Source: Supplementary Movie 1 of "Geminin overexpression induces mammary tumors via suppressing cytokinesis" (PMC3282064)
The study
The authors raise the level of geminin, a protein known for controlling DNA replication, in cultured human mammary epithelial (HME) cells and test what this does during mitosis and cell division. Clone Gem9 carries His-tagged wild-type geminin under a doxycycline-inducible promoter; with doxycycline (2 µg/ml) it makes about 3-4 times the normal amount.

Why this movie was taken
To follow living, induced Gem9 cells over time as they divide. It is one field of cells in transmitted light with a faint green overlay; the paper does not say what the green reports, so it should not be read as geminin. The matching figure legend says "14 days", while the text says 96 h of induction; which applies to the filming is unclear. There are 19 frames; the frame interval and scale are not given, and no clock or scale bar is visible in the first and last frames. No uninduced control is apparent in this file.

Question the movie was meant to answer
How do individual cells with raised geminin behave when they divide, and what is the outcome for each cell?

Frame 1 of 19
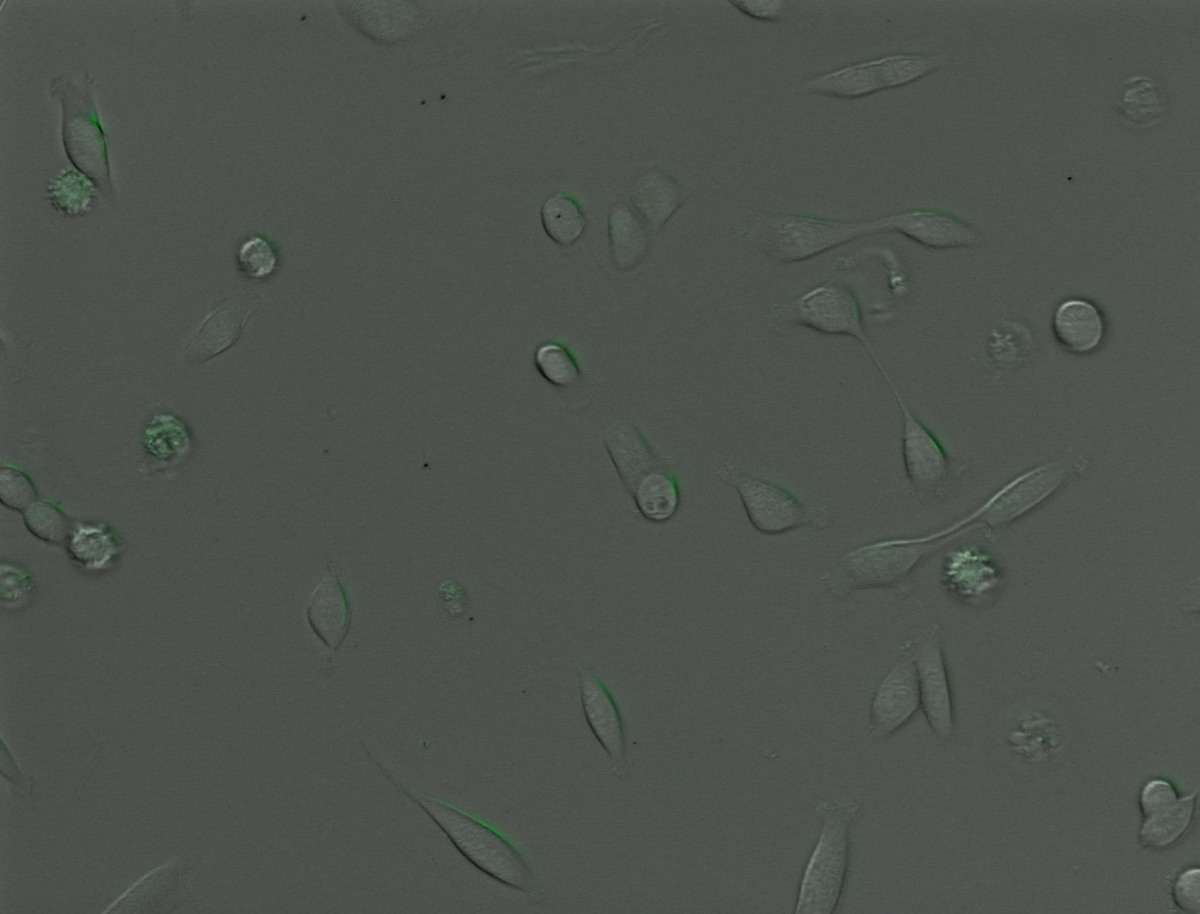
These are human mammary epithelial cells growing sparsely on a dish, induced to make extra geminin. Geminin normally holds back Cdt1 so that DNA is not relicensed for replication in the same cycle. In most somatic cells it is destroyed as cells exit mitosis (PMC3083515), but work in mammary epithelial cells argues that it also has a role during mitosis itself (PMC3218940). The experiment asks what excess geminin does to division. Normally an adherent cell rounds up, aligns and separates its chromosomes, and constricts with an actomyosin ring. The daughters then respread while joined by a thin microtubule-filled bridge, until abscission cuts it.

The population is already mixed. Many cells are flat and spindle-shaped, attached and probably in interphase. A few are smooth and round; one, to the right of the linked pairs, has a faint band across it that could be a metaphase plate, though rounding alone could also mean poor attachment. Several pairs are joined: in the central one, two spread bodies taper into a single long, thin strand, as expected if daughters have crawled apart without abscission. Touching cell processes could look the same, so their history must decide. Scattered crumpled, granular cells may be dead or dying, but a living cell that is blebbing heavily can look alike, and with no control here neither can be pinned on geminin. The overlay mostly follows cell edges and granular cells, and says nothing about geminin level.

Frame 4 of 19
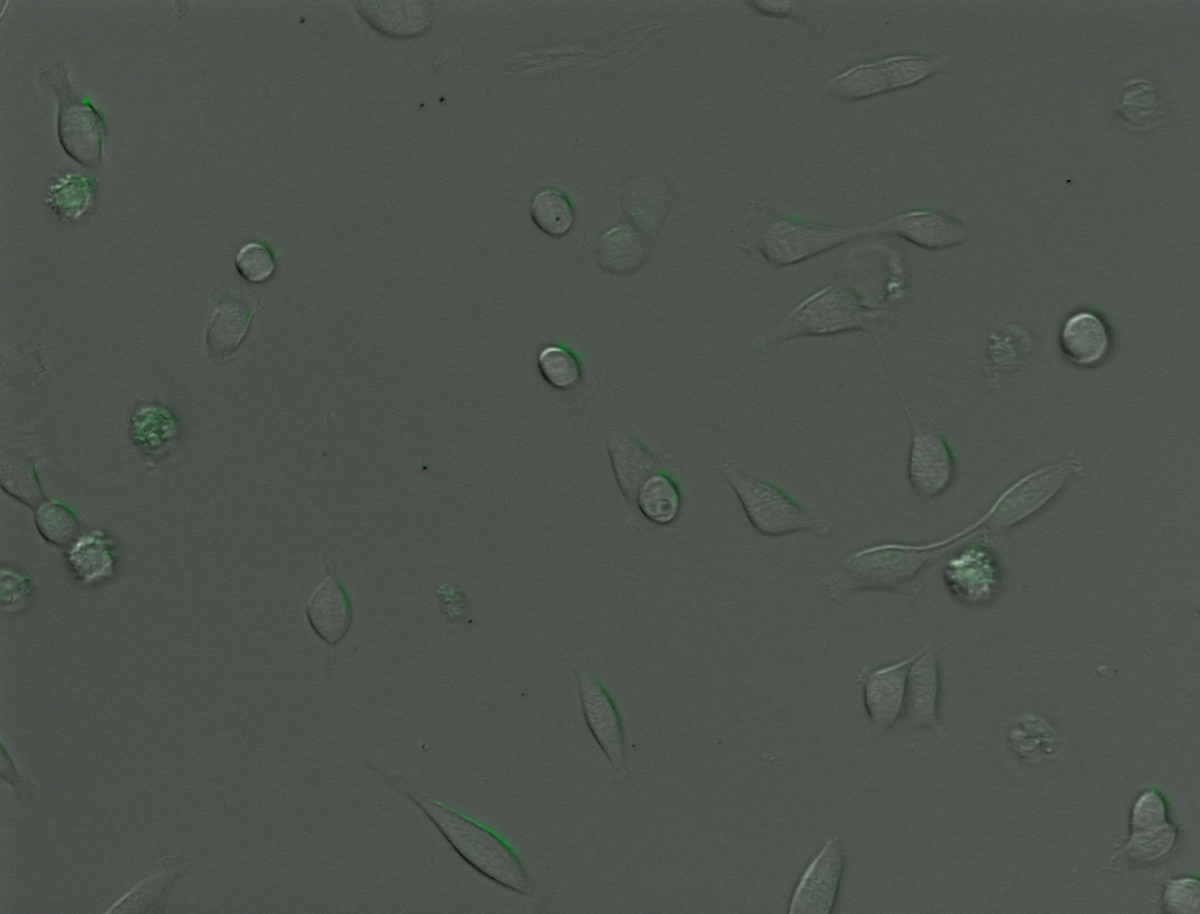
The linked daughters hold their ground while the link between them changes, most clearly in the central pair. The strand keeps about the same length, roughly twice the length of a cell body, so the daughters are not pulling far apart. It fades until barely visible, the upper cell stops tapering into it and spreads a process away from its partner, and the lower cell shortens from a teardrop to an oval as it draws in its fringe. That could be a loss of tension along the link, or the strand lifting slightly out of focus. A faint trace still runs between them, so a cut is not shown, and a retraction fibre remains possible. The two other long pairs, above and below, stay joined by thicker necks.

The round cell to their right no longer shows its band and is slightly oval, but has no furrow. It could be entering anaphase, or its plate may simply have turned or left focus. At the left edge, one of two touching rounded cells flattens and draws out while its partner stays round, perhaps daughters respreading unequally. The small round cell at upper left loses the roughness of its rim and becomes smooth. The other granular cells persist, and I see no new death.

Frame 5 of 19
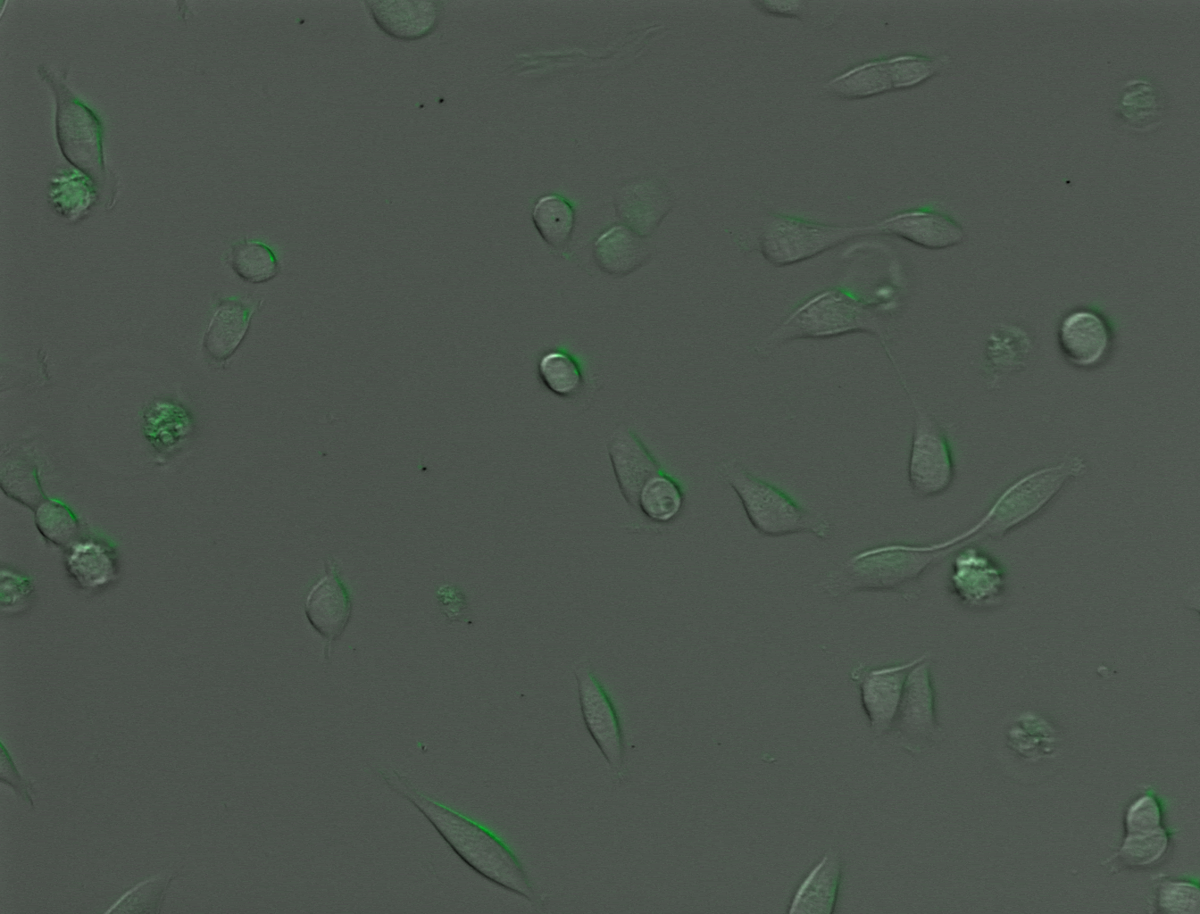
The central pair's link holds. The strand still runs unbroken between the daughters, and the lower cell draws out again into a teardrop that tapers into it, so the strand is probably still bearing tension. That weakens my earlier suggestion that tension was being lost on the way to separation. A persistent intercellular bridge, with abscission delayed, fits, although a retraction fibre still can't be excluded. The long pairs above and below also stay joined, with little change in their necks.

Other cells are reattaching. The small round cell at upper left loses its bright rim, widens and puts out fine projections, as a cell does when it re-forms adhesions and flattens. The small round cell left of the upper long pair extends a short point. In the top right spindle, a cleft between two bodies is sharper, probably a boundary between daughters.

The large round cell at right stays round without a furrow, so the possible anaphase gains no support and prolonged rounding remains open. I see no new death.

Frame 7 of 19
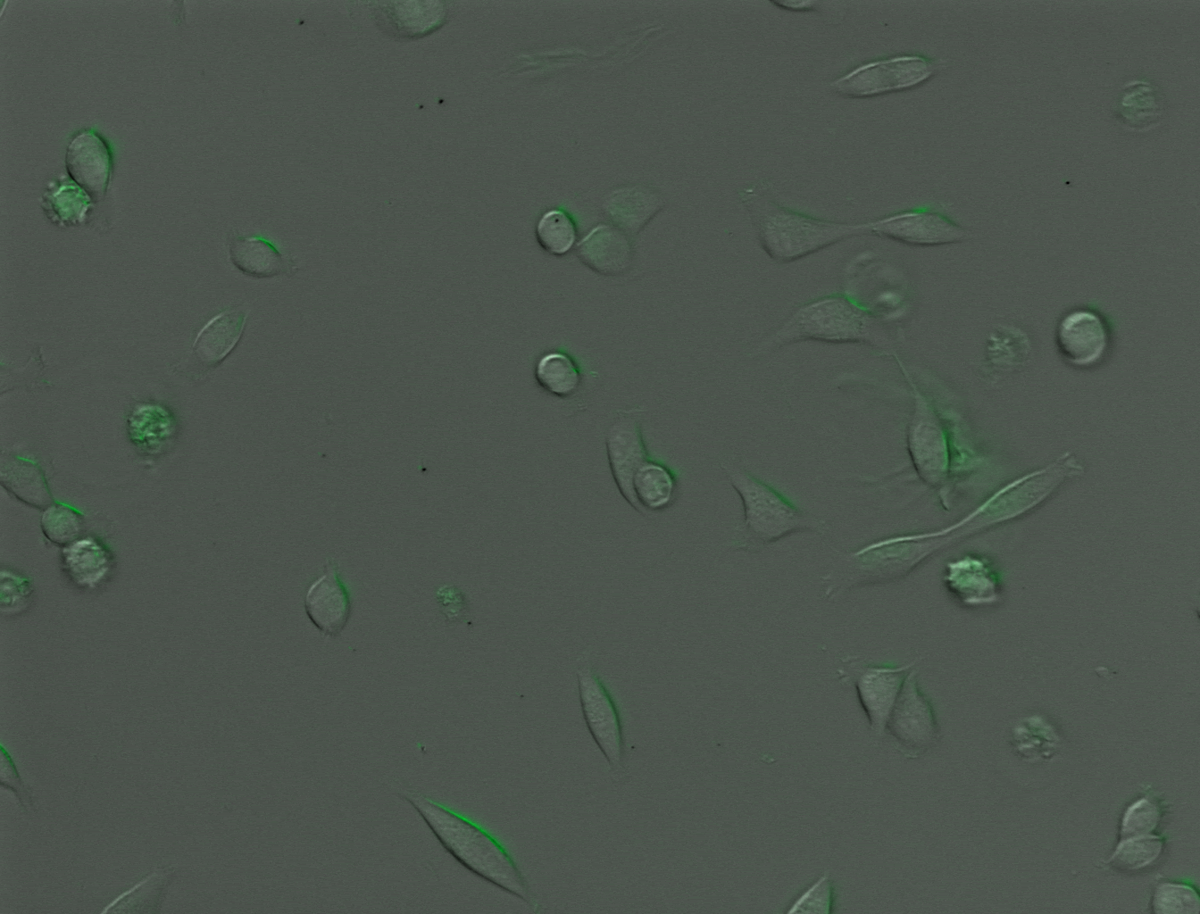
The central daughters now spread toward each other along their tether. The lower cell changes from a teardrop to a spindle and sends a longer taper up the strand, while the upper cell pushes a thin sheet and a small foot down it, so the bare stretch shortens to about half. Cytoplasm may be moving into the link from both ends, or each cell may simply be crawling along it as a guide; either way the strand is uncut. The lower cell also seems to put out a foot at its far end, although blurred material that drifted in lies against it and is not a product of the cell. The upper long pair keeps its neck while its left daughter extends a process away from its partner, motility without separation.

At upper left, the spindle beside a granular cell withdraws its long process and shortens to an oval, which could be mitotic rounding or loss of adhesion. Below it, two compact cells continue flattening and elongating. The round cell left of the upper pair instead withdraws its point.

The sharp line in the top right spindle blurs into a broader darker band but does not disappear, so a boundary between daughters remains possible, as does a gap between two nuclei in one body. The lower right doublet's boundary sharpens. The large round cell is unchanged.

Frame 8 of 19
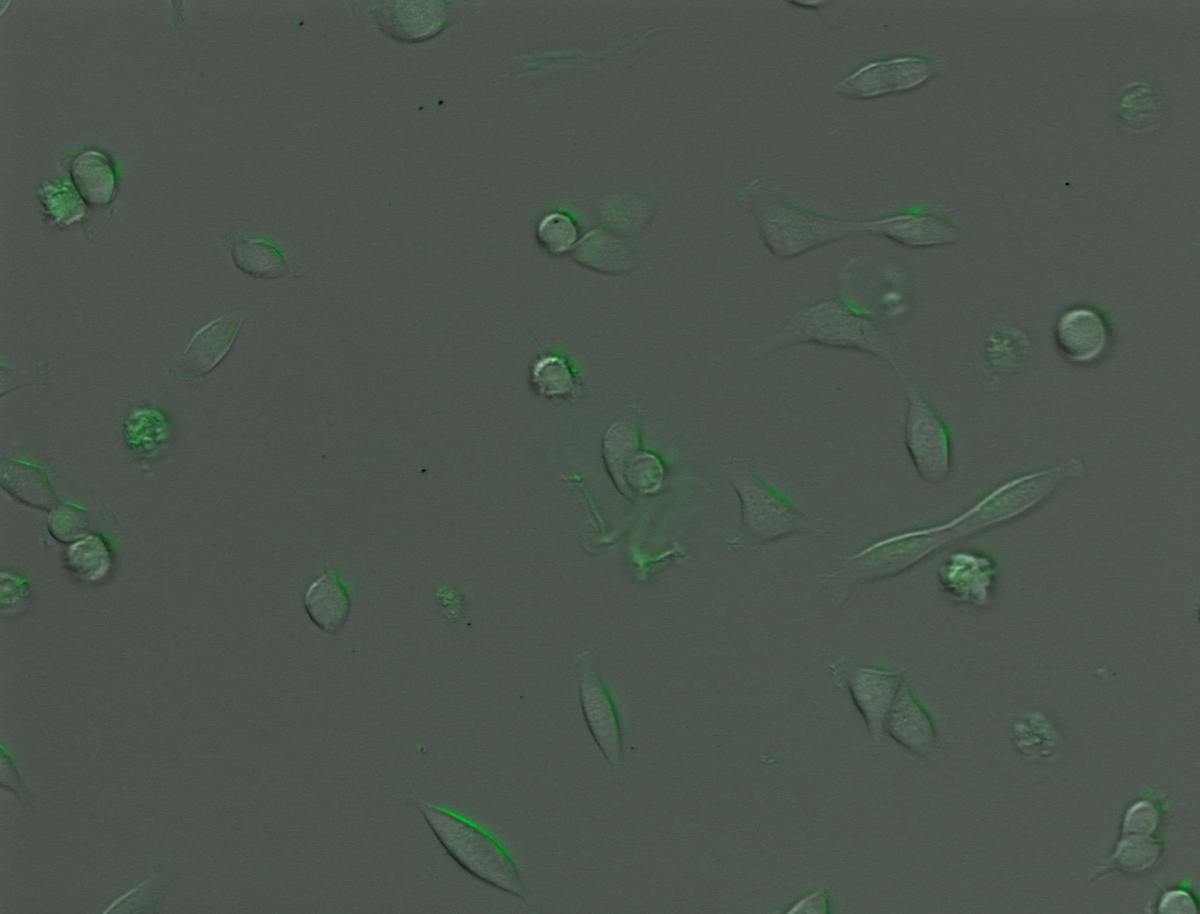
The central daughters stay tethered and close further over their strand, even though the lower one has lost its hold at the far end. Its foot is gone and its tail is now blunt, while its near end still tapers into an unbroken strand. The upper cell now tapers into it again as a wide sheet, leaving only a short thin stretch between them. The far adhesion probably let go while the link held, which favours a persistent connection over a strand about to be cut. Some of that foot may, however, have been the debris that has now drifted away. The other two long pairs keep their necks.

The round cell left of the central pair changes from a smooth outline to a ragged, knobbly one. Such blebbing could be early apoptosis, but cells also bleb as they leave mitosis or respread, so its fate must decide.

At upper left, the shortened cell beside the granular one is now nearly round with a sharp rim, continuing its rounding; mitotic entry and detachment both remain possible. In the lower right doublet, one partner lengthens its process but stays attached. The large round cell still shows no furrow.

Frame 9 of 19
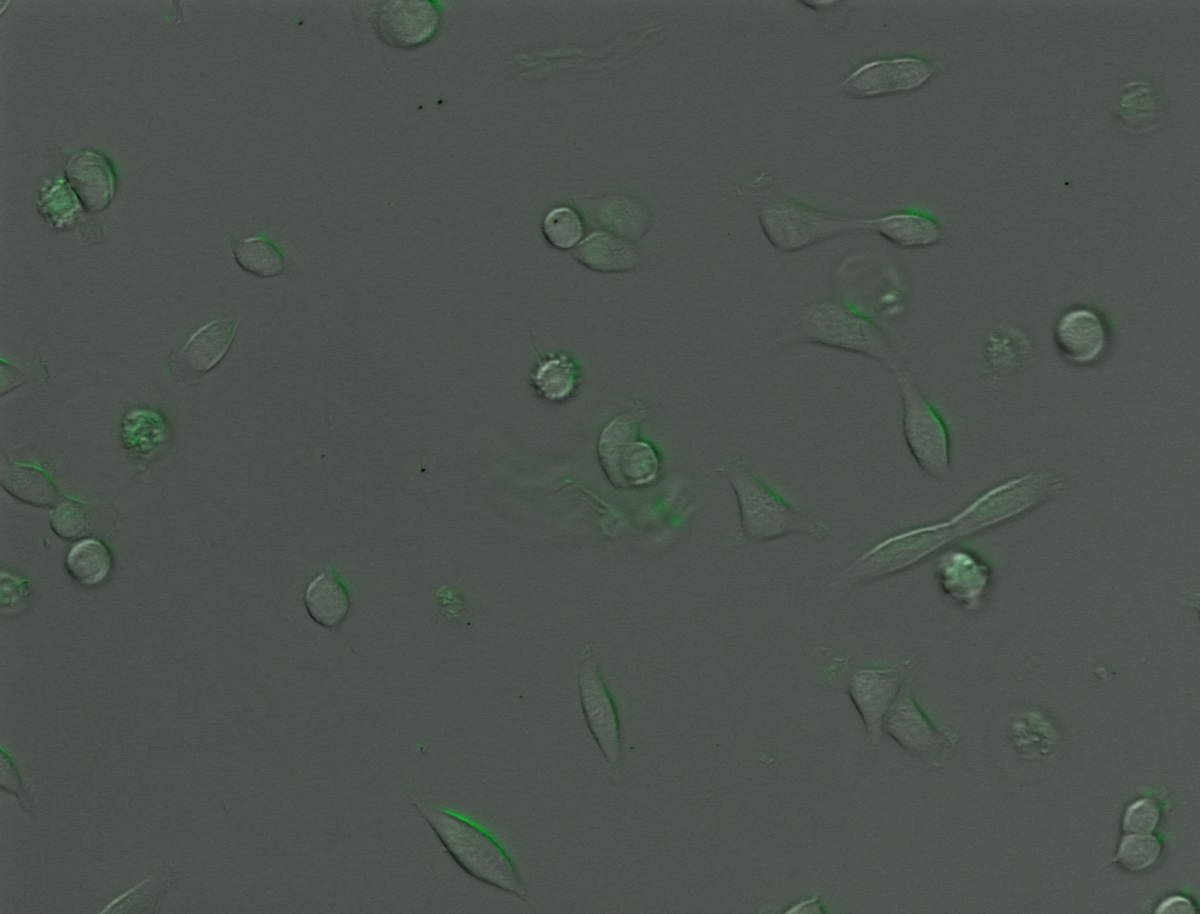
The central pair's link turns from a thin strand into a broad, pale neck, its largest change so far. The lamellae of the two daughters now meet along the line of the strand, and the link is more than twice as wide as one frame ago. If the bodies are continuous, cytoplasm has flowed into a bridge that never sealed; alternatively two thin sheets now overlap where the strand lay. Neither looks like imminent abscission. Meanwhile the outer ends draw in: the upper cell withdraws its trailing process and the lower cell's tail narrows. In the upper long pair, the right daughter loses its outer tip and shortens to an oval, yet its neck remains. Weakening adhesion with cortical contraction probably explains these retractions, and the links outlast those footholds.

The ragged cell left of the central pair now carries small projections around its whole rim. That sustained blebbing makes early apoptosis more plausible, but it has not broken up. By contrast, the lowest cell in the left-edge chain, ragged in every earlier frame, smooths into a sphere, so irregular surfaces here can be reversible.

The cell at the top edge also rounds up, through either mitotic entry or loss of adhesion. The large round cell still has no furrow, and no pair clearly separates.

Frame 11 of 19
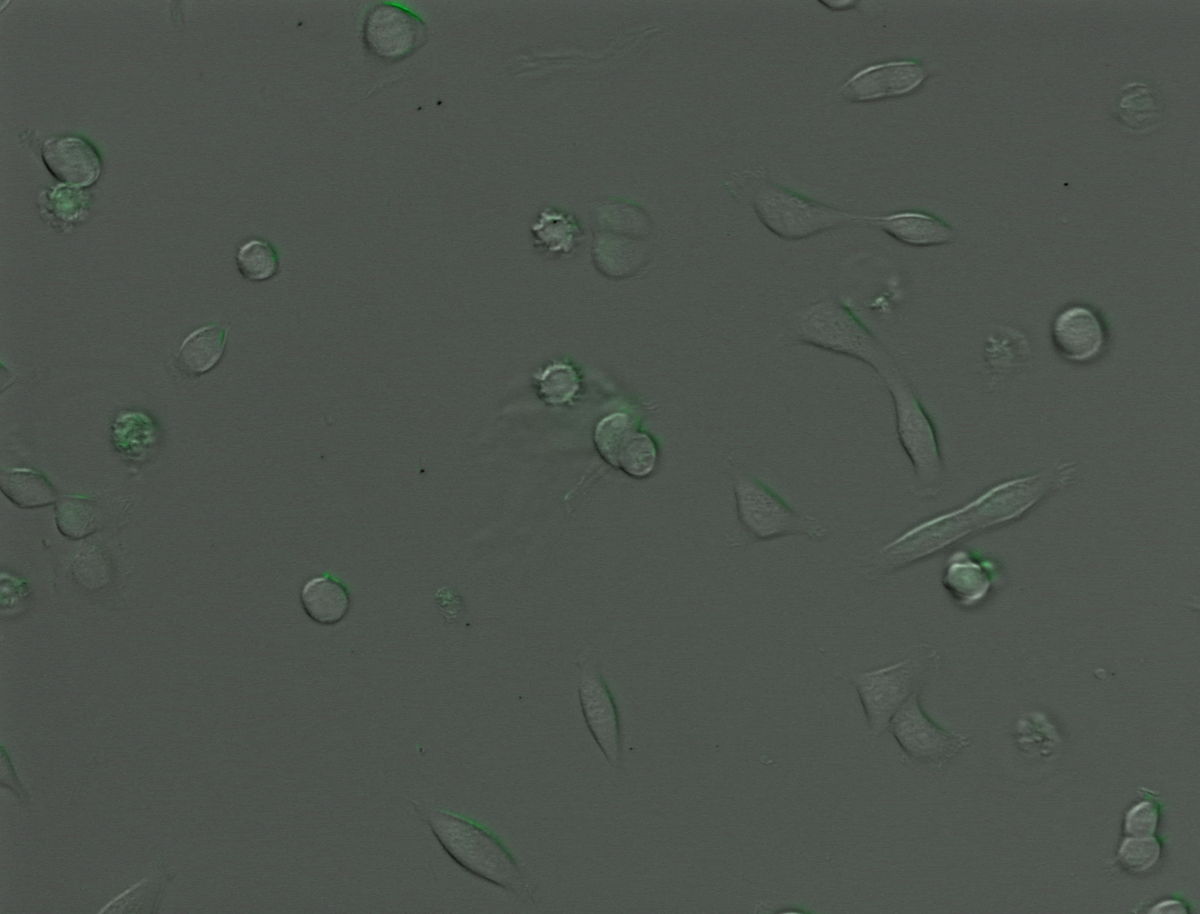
The linked daughters are taking different courses, and none has clearly separated. In the lower long pair, the waist fills until the two bodies look almost like one spindle, while the outer end draws in. Cytoplasm may be flowing back through an unsealed bridge, as in a failing cytokinesis that would leave one binucleate cell, but daughters sliding together would look similar and no nuclei are resolved. The central link also broadens slightly as its lower cell narrows, so it is not thinning toward a cut. The upper pair does the reverse: its daughters stretch outward again and the neck thins but holds.

The smooth round cell left of that pair abruptly turns ragged, while its two neighbours flatten side by side. Apoptosis is plausible, but the earlier ragged cell remains unfragmented, so neither death is shown. By contrast, the lowest cell in the left-edge chain respreads, so its rounding was reversible.

Several other cells round up, including one in the overlapping central doublet. The large round cell still has no furrow, consistent with prolonged mitosis or poor attachment.

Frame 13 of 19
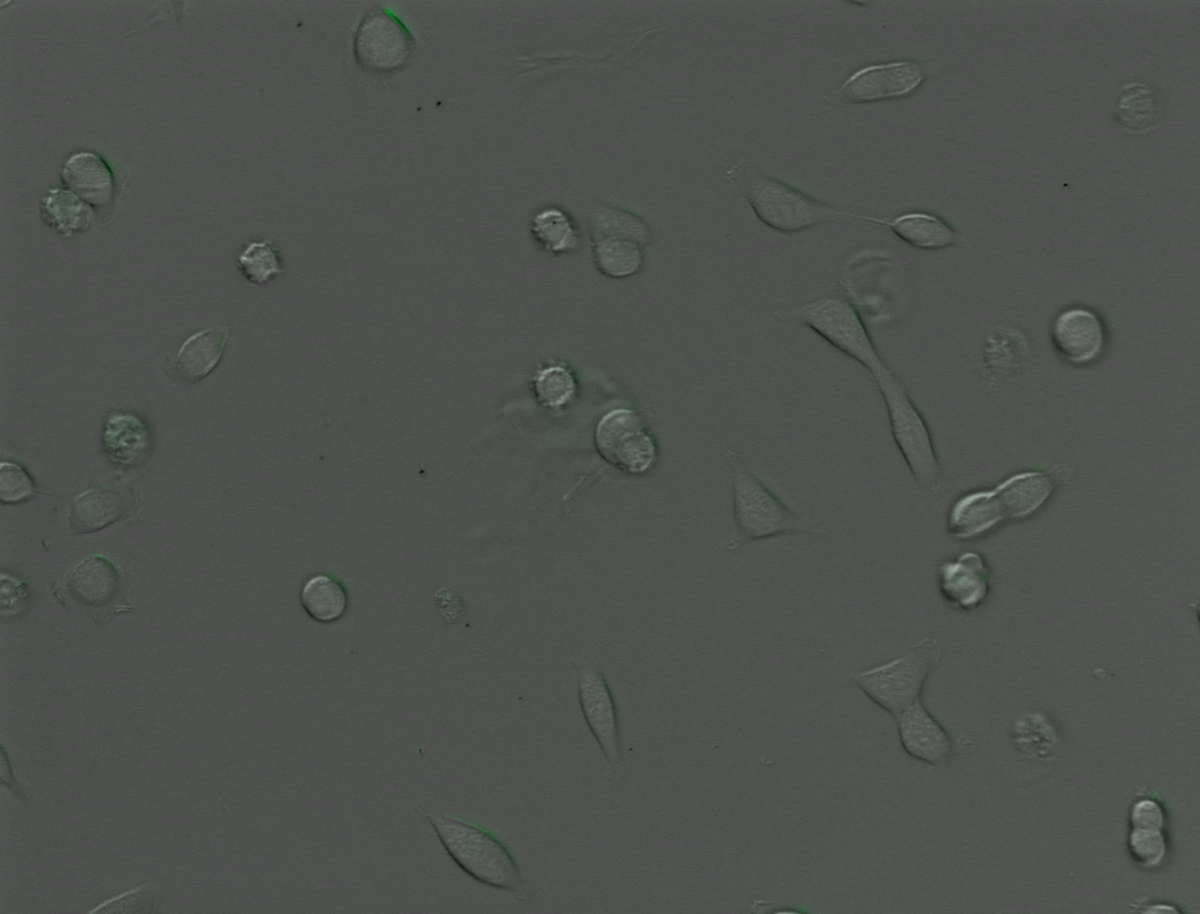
The lower long pair abruptly lets go at one end and contracts into two plump lobes with a sharp waist. Cortical tension probably pulled the bodies in once adhesion failed there, while fine projections still hold the other end. The returning waist weakens my suggestion that they were merging into one cell, though they remain joined. The central pair shortens and straightens, and its broad neck begins to narrow slightly, while the upper pair's strand thins to a thread but holds.

One link does break. The two upper cells of the left-edge chain, which have tapered into a shared waist throughout, come apart: the outer one contracts and trails a fine fibre, while the other spreads away from it. They were perhaps sisters, separating by abscission or by pulling. At lower right, two side-by-side cells draw into an hourglass, so they may be linked too, although the sharp boundary they have shown until now also suits two separate cells adhering.

In the overlapping central doublet, the partners close into nearly one outline and the smaller turns granular; furrow regression, overlap or engulfment could explain this. A small round cell at upper left becomes ragged, possibly entering apoptosis. The rounded cell beside the granular one at upper left shows a pale band across it, perhaps a metaphase plate but equally a surface fold. The large round cell stays unfurrowed.

